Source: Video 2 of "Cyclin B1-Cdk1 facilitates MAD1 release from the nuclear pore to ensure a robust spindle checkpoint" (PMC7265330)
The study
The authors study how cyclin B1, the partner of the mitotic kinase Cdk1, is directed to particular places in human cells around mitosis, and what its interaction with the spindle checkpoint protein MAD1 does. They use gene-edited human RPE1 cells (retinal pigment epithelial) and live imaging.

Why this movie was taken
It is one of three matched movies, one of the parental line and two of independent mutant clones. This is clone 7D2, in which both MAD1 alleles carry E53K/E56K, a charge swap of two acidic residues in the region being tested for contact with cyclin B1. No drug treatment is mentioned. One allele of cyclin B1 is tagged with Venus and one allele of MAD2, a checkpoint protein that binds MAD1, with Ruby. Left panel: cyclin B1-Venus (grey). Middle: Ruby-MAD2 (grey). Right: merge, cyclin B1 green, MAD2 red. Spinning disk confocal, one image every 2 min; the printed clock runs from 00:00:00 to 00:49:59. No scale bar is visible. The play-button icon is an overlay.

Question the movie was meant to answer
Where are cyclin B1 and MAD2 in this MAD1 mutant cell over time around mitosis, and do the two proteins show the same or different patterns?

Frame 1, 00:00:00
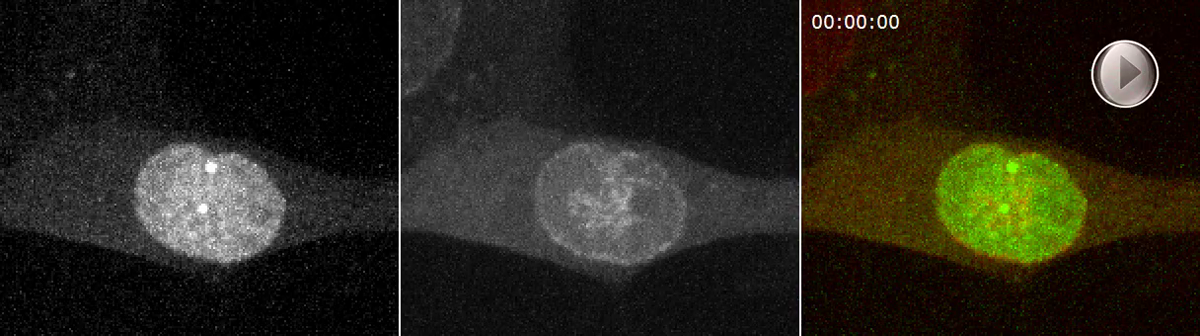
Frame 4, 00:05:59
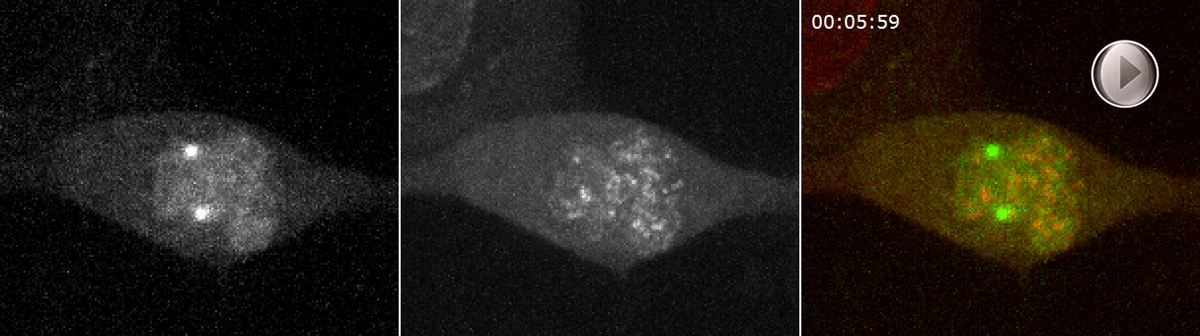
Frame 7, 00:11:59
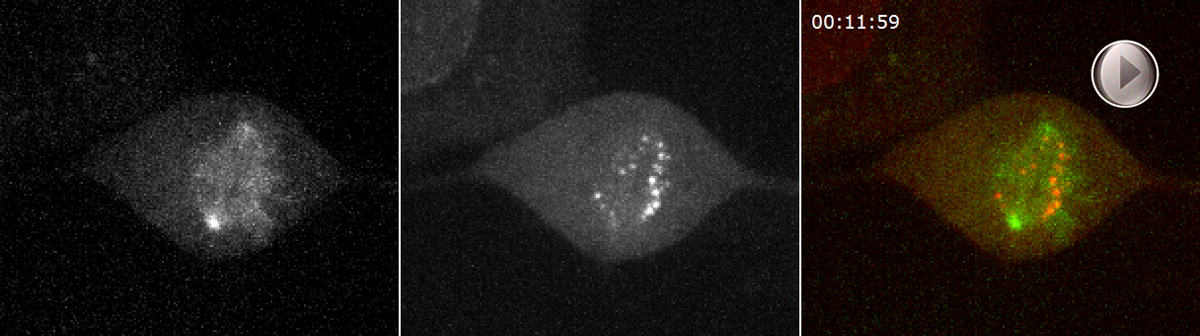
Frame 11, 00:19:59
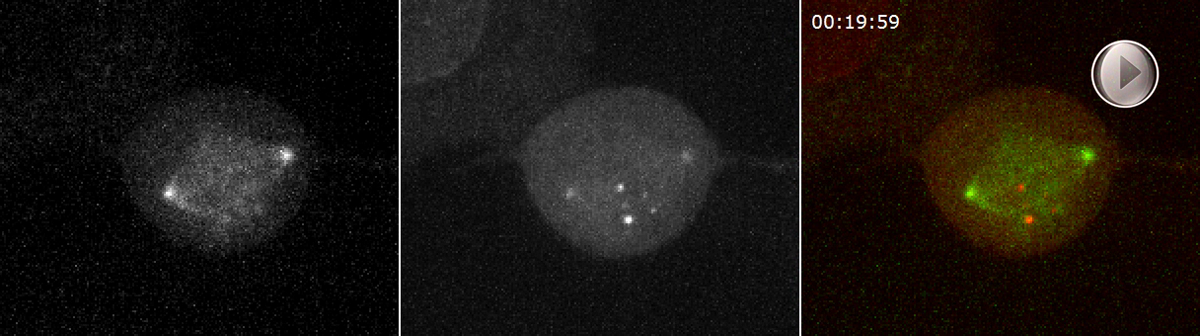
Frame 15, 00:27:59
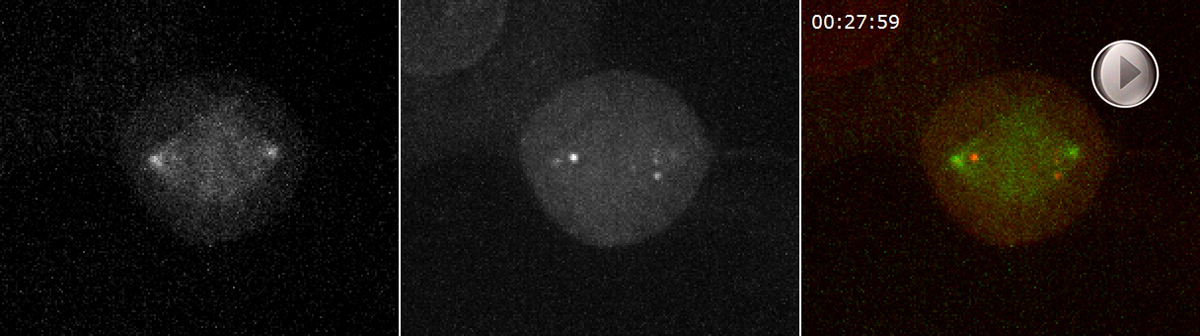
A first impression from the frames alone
Mutant-MAD1 cell holds MAD2 in its nuclear-rim pattern until the envelope fails, then loads many kinetochores within one interval. Seen: Ruby-MAD2 keeps a rim and irregular interior patches through 00:03:59 while cyclin B1 already fills the nucleus. Distinct puncta appear only at 00:05:59, when the nuclear boundary is lost. The earlier notes report that the matched parental cell has puncta while its nucleus is still bounded, and that the second mutant clone resembles this cell. Inference: docking of cyclin B1-Cdk1 on MAD1's acidic patch may help release MAD1-MAD2 from nuclear pores before breakdown. Envelope disassembly would then release it by default in the mutant. This would give cyclin B1 a timing role in arming the checkpoint, not only a role at kinetochores.

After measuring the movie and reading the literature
Checkpoint protein reaches mutant chromosomes only at envelope breakdown
In two of two undrugged cells whose MAD1 cannot bind cyclin B1, the checkpoint protein MAD2 gathered on chromosomes only as the nuclear envelope broke down, whereas it was already there beforehand in the one undrugged normal cell; this is the published main result of the paper the movie comes from.

As human cells prepare to divide, the checkpoint proteins MAD1 and MAD2 move from nuclear pores to kinetochores. The first reader saw that in this MAD1-mutant cell MAD2 keeps its rim pattern until the envelope fails, then appears on many kinetochores within one interval, and proposed that cyclin B1-Cdk1 docked on MAD1 helps release it.

What cannot be tested here comes first: no movie contains a pore marker or a rupture reporter, MAD1 itself is not imaged, and the tethered mutant (Video 9) was not opened. The movies show timing, not cause.

The timing holds in 2 of 2 undrugged mutant cells. In Video 2 strong MAD2 puncta go 1, 1, 0, then 9, 17, 18 while the cyclin B1 step at the nuclear edge falls from 0.28 to 0.20 between frames 3 and 4. In Video 3 they go 6 to 20 in the step where the edge falls 0.26 to 0.17. The undrugged parental cell (1 of 1) already has 72-75 strong puncta with a sharp edge, and in tethered parental Video 8 MAD2-MIS12 correlation reaches 0.76 before the outline is lost.

Three measurements narrow the claim. The mutant rim fades before breakdown and the parental cell keeps a rim too, so rim retention does not separate the lines. With reversine, the mutant cell shows no loading even after breakdown, and the parental cell also loads late. The last agrees with the paper's view that MPS1 cooperates with cyclin B1, but means docking is not the only timer.

The mechanism rests on the paper. Fig. 5B plots the delay in at least 40 cells per clone; the text says 7D2 recruits no MAD2 until NEBD; mutant MAD1 colocalises more with TPR and cyclin B1 less; pore tethering gave earlier release in 10 of 10 cells. The main rival, weaker docking at the corona, comes from Allan et al., who regard the two roles as consecutive. It may contribute, and my rim and reversine measurements leave it somewhat more room, but it does not easily explain the tethering rescue (inference).

This is therefore the title result of the source paper, not a new finding. One clerical point: by eye, the Fig. 5A row labelled 8B12 is the Video 2 cell, labelled 7D2, with columns marked three minutes apart instead of two; Fig. 2C shows the same exchange. Both clones carry the same mutation, so no conclusion changes, but the movies should not be used for clone-specific timing without checking.

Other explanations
1. Weaker kinetochore docking (cyclin B1 as corona scaffold) rather than pore retention. For: Allan et al. 2020; low 8B12 plateau in Fig. 5B; rim persists in both lines; no measurable loading in mutant plus reversine even after breakdown. Against: MAD1-TPR colocalisation and pore-tethering rescue in the paper. About 15% as main cause; likely contributor.
2. Clone difference or a chance pair of cells. For: only three undrugged cells here. Against: two independent clones sequenced, at least 40 cells each, parental also single-cell cloned by the authors' statement. About 3%.
3. Display scaling, focus or missed planes. For: displays differ. Against: relative contrast; same measure finds 72 strong parental puncta; Fig. 2C shows these cells as maximum projections. About 2%.
4. Parental recording started nearer to breakdown. Against: all three soften within frames 3-4 and parental puncta are present two frames earlier. Rejected.

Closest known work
PMC7265330 (opened; source paper): same cells, observation, mechanism and rescue. Nothing is left as new except the clerical label mismatch.
PMC7298293 (opened, passages; Allan et al. 2020): nearest independent paper; acidic MAD1 residues (E52K/E53K/E56K) bind cyclin B1, which scaffolds MAD1 at the corona; it cites Jackman's delay until NEBD 'or just before'. Differs: acts later, at unattached kinetochores.
PMC6446853 (opened, passages; Alfonso-Pérez et al. 2019): MAD1 recruits CDK1-CCNB1 to kinetochores; the passages read do not test pore release timing.
PMC5253641 (abstract only): CDC20-MAD2 forms in early prophase in HeLa.

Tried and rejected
My first version called Video 6 too bright to use; that was an effect of the viewing gain (0.1-0.6% saturated), and measuring it showed late loading in parental cells with reversine, now reported. It also counted Video 7 as agreeing by eye; measurement shows no loading at all in the first 10 frames, so that is withdrawn as a repeat. A first script failed on array sizes. Raw intensity comparison between movies rejected. No figure files in the sandbox for registration. Searches did not return the Drosophila MPS1-Megator paper.

